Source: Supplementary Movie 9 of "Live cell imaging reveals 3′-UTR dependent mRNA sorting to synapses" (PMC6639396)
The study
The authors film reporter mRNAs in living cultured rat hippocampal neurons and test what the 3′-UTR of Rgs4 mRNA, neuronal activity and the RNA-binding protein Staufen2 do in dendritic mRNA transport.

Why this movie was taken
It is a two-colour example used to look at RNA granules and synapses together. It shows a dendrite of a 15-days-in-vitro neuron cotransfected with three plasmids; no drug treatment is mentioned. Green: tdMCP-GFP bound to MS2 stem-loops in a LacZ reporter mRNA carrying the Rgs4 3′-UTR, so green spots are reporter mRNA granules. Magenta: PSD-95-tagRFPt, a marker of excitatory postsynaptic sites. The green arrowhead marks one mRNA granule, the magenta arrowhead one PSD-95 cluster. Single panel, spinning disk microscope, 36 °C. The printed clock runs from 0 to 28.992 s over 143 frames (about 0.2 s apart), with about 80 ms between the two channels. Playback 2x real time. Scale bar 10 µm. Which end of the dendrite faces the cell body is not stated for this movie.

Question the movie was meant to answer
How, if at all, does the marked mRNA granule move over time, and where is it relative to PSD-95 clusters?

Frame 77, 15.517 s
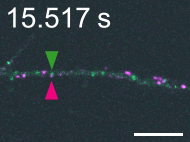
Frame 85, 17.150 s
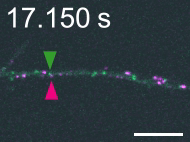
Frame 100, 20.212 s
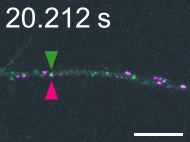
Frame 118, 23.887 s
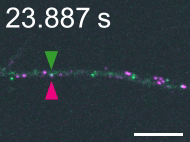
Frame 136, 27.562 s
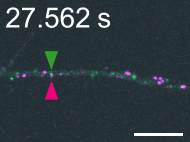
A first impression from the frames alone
The granule overshoots, comes back along a slanted path and settles off its travelling line, nearer the postsynaptic cluster. Frames: the granule passes the cluster by about 0.5 µm by 16.1 s. It returns by about 17.6 s and then stays for more than 11 s. During the return the combined signal is drawn out obliquely between the overshoot position and the cluster. The resting centre is about 0.2-0.3 µm closer to the cluster, across the shaft, than the line the granule ran along. Known: microtubules run along the shaft, while actin is enriched at spine bases. Inference: the granule may be handed from a microtubule track to an anchor beside the synapse, or pulled back on a tether. A plain motor stall would be expected to leave it on its travelling line. The shift is near the resolution limit and comes from one granule.

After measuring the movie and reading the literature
RNA granule overshoots, returns, stops beside synapse marker
In one film, a travelling RNA particle in a nerve-cell branch runs about half a micrometre past a synapse marker, comes back after about a second and rests 0.14-0.20 µm to the side of its path, nearer the marker; what causes this was not tested, and only part of it repeats in a second film.

The decisive test, actin or motor perturbation with a membrane marker, cannot be run on these films. What can be checked is the movement.

In this movie (one granule, one arrival) the RNA granule runs at about 1.2 µm/s, passes the PSD-95 cluster by 0.57 µm at 16.1 s, stays there about a second, hops back obliquely at about 17.3 s and remains for 11.6 s. Its resting position lies 0.91 +/- 0.06 px off its own run line, towards PSD-95. Injected spots were recovered without bias. Two single PSD-95 spots drifted 0.3-0.4 px in the same direction, while registration of the local image gives at most about 0.2 px, so I state the step as 0.14-0.20 µm. Channel offset cannot cause it, because both positions are in green. Much of the oblique streak is the constant green signal of the PSD-95 spot.

Movie 10 is the only other film here with PSD-95. Both its granules overshoot and come back, making 3 of 3 at marked clusters, in examples chosen by the authors. Granule A then draws in across the shaft, from 1.5 to 0.3 px from the cluster line, but its incoming path was already nearly level with the cluster, and it later sits 0.6-0.7 px away. So drawing in after the overshoot is 2 of 2, and resting off the travelling line towards PSD-95 is 1 of 2. One of the two granules later leaves; because they overlapped, I cannot say which.

Other stops do not settle it. Earlier rests of the same granule differ by 0.09 µm sideways. A reversal of the second granule and one Movie 4 stop show no clear step, which speaks mildly against pure chance. A Movie 4 granule overshoots and returns, but synapses are unmarked there.

The cause is therefore untested. I favour ordinary bidirectional transport ending in a pause at another position across the shaft (about 65%, inferred); an anchor beside the synapse is about 20%. Such anchoring is known for lysosomes at actin patches (PMC6669925).

Fig. 4a plots this granule, and the small overshoot is visible there. Its one-dimensional kymographs, and Supplementary Fig. 5, leave out position across the shaft. The sideways step is what remains new, in one granule.

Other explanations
1. Handover from a microtubule to an anchor, such as an actin patch, beside the synapse: about 20%. For: step towards PSD-95, stop of at least 11.6 s, and Movie 10 granule A drawing in by about 0.25 µm over about 10 s. Myosin Va tethers lysosomes at actin patches by synapses (PMC6669925). Against: no actin or motor marker; 1 of 2 on the travelling-line test; granule A later sits 0.6-0.7 px away again (fits poor, spot splits in two). One of the two Movie 10 granules leaves; they overlap first, so which one is uncertain.
2. Elastic tether: about 5%. For: return to near the cluster in 2 of 2. Against: about 1 s hover, then a hop; only slight broadening.
3. Motor reversal or switch to a neighbouring microtubule: included in the best explanation, not separable at 0.2 s.
4. Drift, crosstalk or fit artefact for the step: about 5%. Local drift up to 0.2 px by registration, 0.4 px by single spots, against a 0.9 px step.
5. Movement in depth: the granule is brighter at rest (amplitude about 145 against 85), so likely as well; it does not alone shift the centroid sideways.

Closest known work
Nearest: PMC6639396 (source, opened in passages): same granule, overshoot visible in Fig. 4a; what is left is the 0.14-0.20 µm sideways step.
PMC6669925 (opened in passages): actin patches at spine bases and shaft synapses stall lysosomes, with myosin Va as tether; same proposed mechanism, with actin imaged and perturbed, but organelles and not mRNA.
PMC10914971 (opened in passages): BDNF mRNA granules become stationary in the shaft at spine bases within 15 min of chemical LTP; same place of stopping, stimulated, 1 frame/s, along-shaft motion.
PMC10946522 (opened in passages): beta-actin and Arc mRNPs as runs and rests in 1D kymograph tracks at 0.2 s; no sideways analysis.
PMC5783941, PMC11737055: abstract openings only.

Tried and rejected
Tests run: duplicate frames, fit bias by injection, drift by spots and by registration, crosstalk, comparison stops. A stretched granule on return is mostly explained by the constant green signal of the PSD-95 spot. Comparison of equal-size sideways shifts far from PSD-95 was inconclusive, so the refutation criterion was not met. Movie 10 two-spot fits swap labels near frames 48-49 (the spot printed 'B' in a check after frame 49 is granule A), and after frame 112 split one granule into two; single fits put it at y 69.5. My first version said Movie 10 showed no movement towards PSD-95; a check corrected this. The first Movie 4 track was spoiled by the arrowhead and the second jumped to a stationary spot, so few Movie 4 run positions are usable. The overshooting Movie 4 granule shifted +0.7 px in y, of which shaft slope explains about 0.4, and a synapse there cannot be excluded. The beta-actin uncaging paper cited by the authors was searched for and not found.

